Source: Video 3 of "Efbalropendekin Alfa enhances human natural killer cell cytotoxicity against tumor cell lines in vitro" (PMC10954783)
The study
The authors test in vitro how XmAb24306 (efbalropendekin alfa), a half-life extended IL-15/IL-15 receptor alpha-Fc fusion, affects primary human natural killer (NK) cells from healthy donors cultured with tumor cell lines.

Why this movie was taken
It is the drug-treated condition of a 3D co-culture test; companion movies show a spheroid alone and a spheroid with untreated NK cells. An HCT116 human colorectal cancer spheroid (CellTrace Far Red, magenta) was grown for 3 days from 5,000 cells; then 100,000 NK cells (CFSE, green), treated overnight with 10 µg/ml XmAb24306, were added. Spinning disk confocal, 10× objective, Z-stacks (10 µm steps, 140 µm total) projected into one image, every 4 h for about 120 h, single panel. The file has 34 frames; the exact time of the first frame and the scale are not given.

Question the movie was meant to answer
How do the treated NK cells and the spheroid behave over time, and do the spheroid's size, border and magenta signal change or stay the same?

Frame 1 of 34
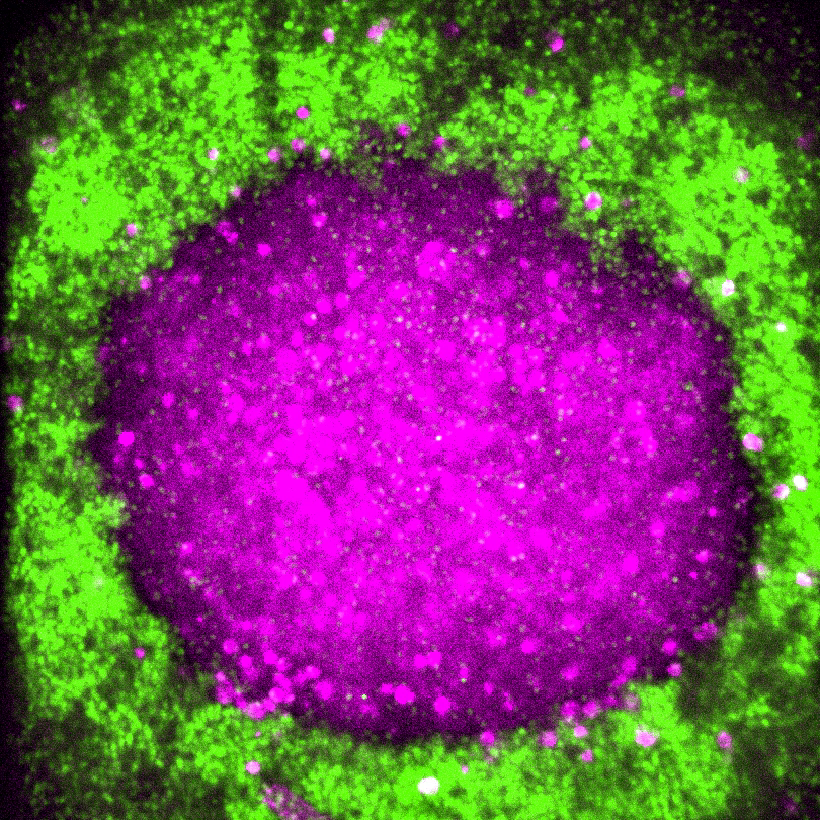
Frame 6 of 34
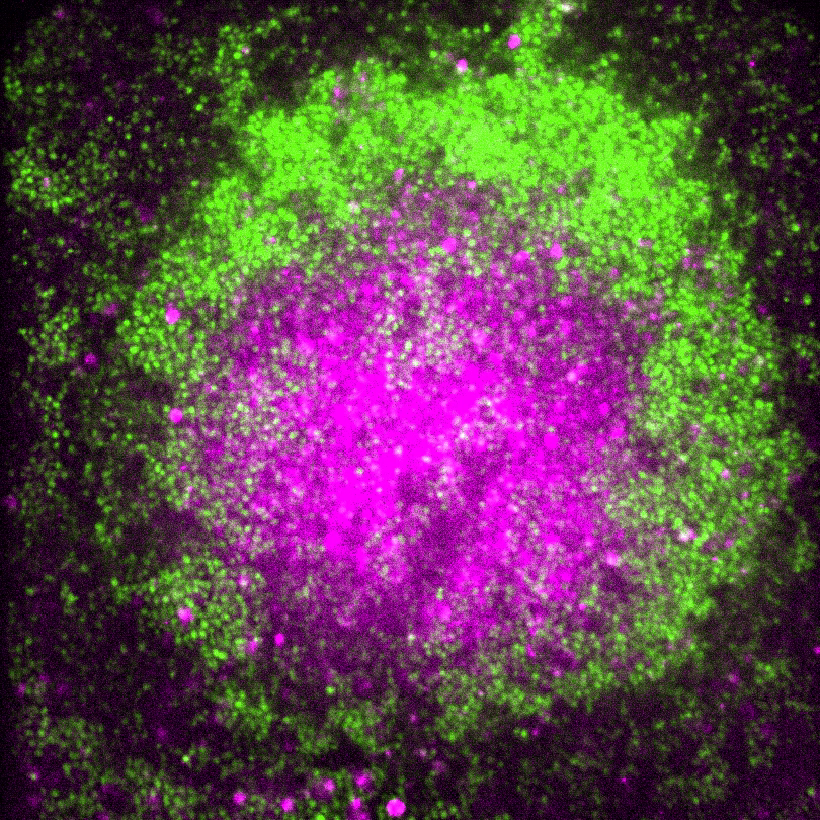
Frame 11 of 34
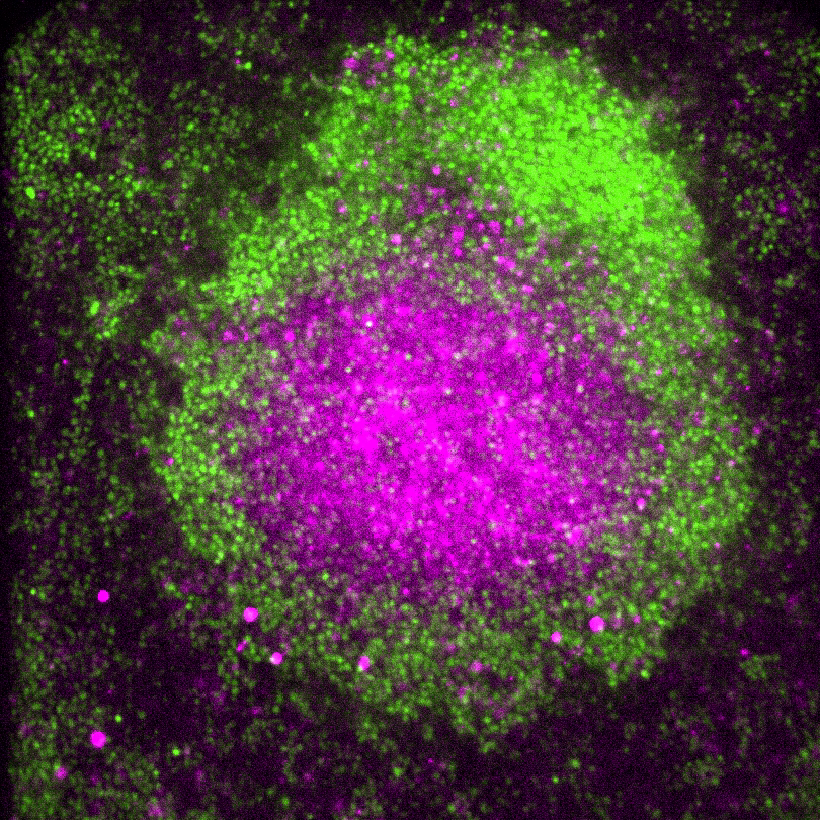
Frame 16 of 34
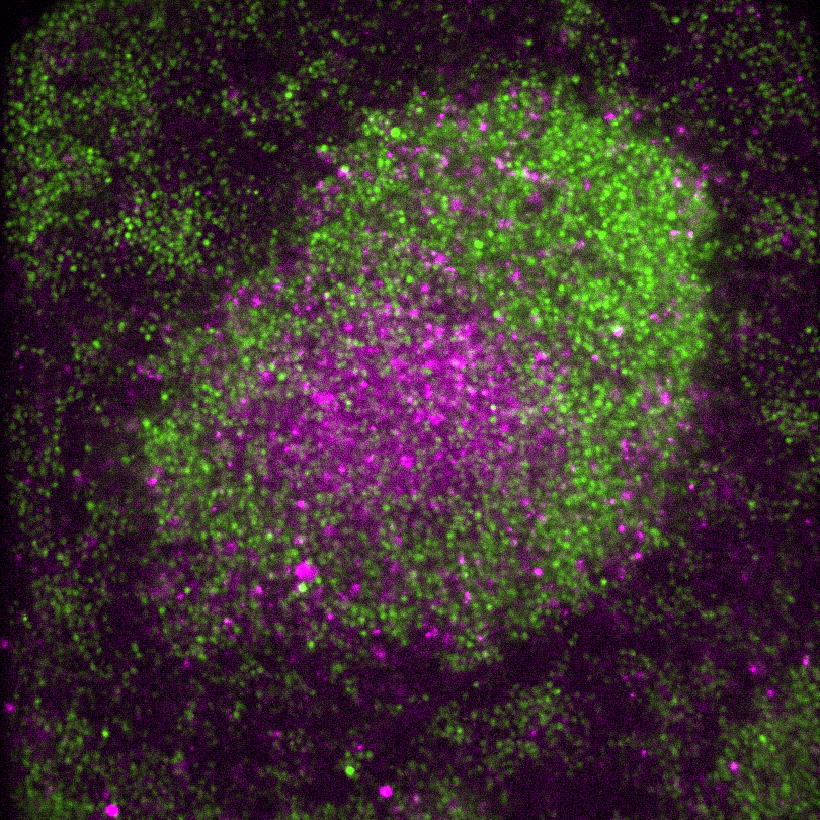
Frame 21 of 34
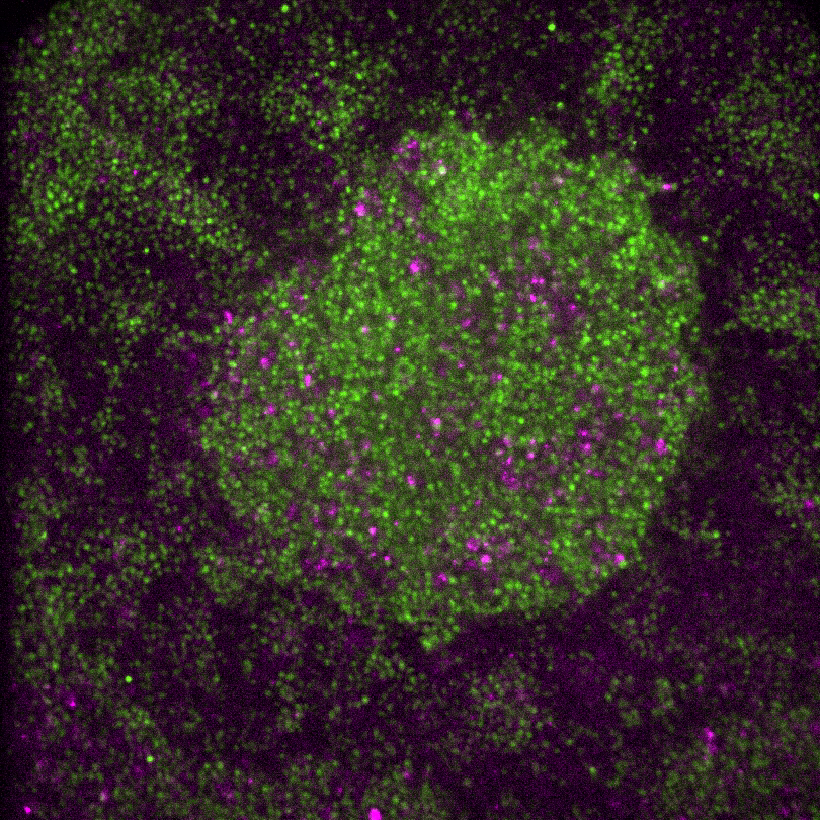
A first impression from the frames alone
NK cells first speckle the tumor on the side away from their main mass. Seen: in frames 3-4 the NK cells mass on one flank and meet the tumor along a fairly distinct front, with few CFSE cells on the adjacent tumor. In frames 4-5 fine CFSE speckles instead cover the opposite tumor face, where the surrounding NK field is sparse. Inference: NK density outside the tumor may not set entry. Dispersed cells could mix with the tumor while a packed cluster is held by NK-NK adhesion, or two functional NK states may coexist. Tilting of the spheroid, or NK cells riding over its top, could give the same projection.

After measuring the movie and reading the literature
Early uneven NK speckling is brief and ambiguous
In 2 frames of one treated well, more immune-cell dots overlie the tumor side facing away from the dense immune-cell mass, but an untreated well with no such mass is lopsided the same way for 9 frames, and the flat projection cannot show whether any dot is inside the tumor.

The decisive test, Z-sections separating NK cells on the tumor from those inside it, cannot be run: only projections are published. Side-resolved killing and replicate treated wells are missing too.

IL-15-stimulated NK cells were added to a colorectal tumor spheroid. The first reader saw them mass on one flank while fine speckles appeared first over the opposite face, and suggested that packed NK cells are held back while dispersed ones enter.

The picture is partly there, in 2 of 10 frames of one well. At 60-120 px inside the tumor outline, density near against far from the mass was 30±5/51±3 in frame 4 and 47±4/61±4 in frame 5. Frame 3 has the opposite sign and by frame 6 the near side leads, 67±5/47±5. Bright inserted spots were recovered equally on both sides; faint ones were recovered poorly and slightly better on the far side.

The premise that the far side lacked NK neighbours fails on history. A dense ring surrounded the tumor in frames 1-2. The far-outside share of green then fell from 41% to 10% in one frame, as the tumor's projected centre moved 40-50 px towards the vacated side and its texture blurred. With a circle fixed at the frame-2 centre, the frame 4 contrast reverses (-0.10).

The untreated well speaks most strongly against the claim. It has no one-sided mass, yet more spots overlie the same lower side in its first 9 of 12 frames, at contrasts up to 0.20 (low threshold) and 0.41 (high threshold). Its speckle density is similar or higher, and its tumor core survives. Overlying speckles therefore do not measure entry or killing.

Evidence against my reading: frame 4 at the low threshold (0.26) exceeds every control frame; treated frames 1-3 lean the other way, so no constant bias explains everything; sharpness does not demonstrate tilt; and stage drift was not measurable. Position and projection in a moving assembly is thus an inference, about 60% likely. Slow entry from a packed aggregate remains possible, about 12-15%.

The paper reports infiltration within 24 h and border loss. Figure 2 plots area and dye only; its treated 8 h panel shows uneven green masses without comment. The supplementary pages opened concern NK purity and myeloma lines. The nearest opened paper finds NK cells massed at the spheroid periphery with 16-20% infiltrating; another counts by Z position after excluding the external layer. I found no report of opposite-side-first entry in few searches, and this movie does not establish it.

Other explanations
1. Real entry by dispersed cells, with a packed cluster held back by NK-NK adhesion (about 15%). For: a near-side deficit at depth in frame 4 with balanced recovery of bright inserted spots; the frame 4 contrast beats the control at one threshold. Against: 2 of 10 frames; the near side leads by frame 6 and to frame 10; the far side touched dense NK cells until frame 2; same-side bias in the untreated well. Tumor near edge moved 210 to 125 px then back to 201 (frames 2, 4, 6), which looks like shift or occlusion rather than loss.
2. Near-side NK cells hidden by haze or lying outside the 140 µm stack (about 10%). Haze is disfavoured for bright spots by a check, but not for faint ones; stack limits are untested.
3. Random lopsidedness of one well (about 10-15%): angular amplitudes 0.15-0.19 in treated frames 4-5, 0.07-0.21 in control frames 1-9. Not excluded.
4. Two functional NK states (under 5%): no state marker and no killing readout by side.

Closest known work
Nearest: PMC4422268 (opened at passages): human NK cells with cervical tumor spheroids; most NK cells sit in 'proliferation cones' at the periphery, 16-20% infiltrate. Same: dense peripheral mass plus a minority infiltrating. Left as new, if real: opposite-side-first order, which this movie does not establish.
PMC6417026 (opened at passages): IL-15 raises T and NK infiltration of HT29 colorectal spheroids at 24 h. No asymmetry in those passages.
PMC7786051 (opened at passages): CFSE NK cells in colorectal spheroids, excluding the external NK layer and counting at 10 Z positions: the test missing here.
PMC7669268 (opened at passages): CTLs accumulate at tumouroid edges by homotypic CCL3/CCL4 signalling; T cells, not shown for the NK clusters here.
PMC12520373 (opened at one passage): NK spheroid-killing protocol; nothing on direction of entry found.

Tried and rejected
- Full-mask sector counts: same direction, smaller contrast (frame 4 58/44.5, frame 5 68/54 far/near).
- Local magenta sharpness as proof of tilt: not clean, rejected.
- Border phase correlation for drift: errors mostly about 0.9 or higher in the treated movie, uninformative.
- Magenta at far-face spots: no dip in treated frames 4-5 (1.020, 1.025) or control frames 1-12 (1.014-1.045); undecided between overlay and entry.
- Frame-2-centred circle applied to the control movie: not meaningful, ignored.
- Tumor edges after frame 16: threshold collapses.

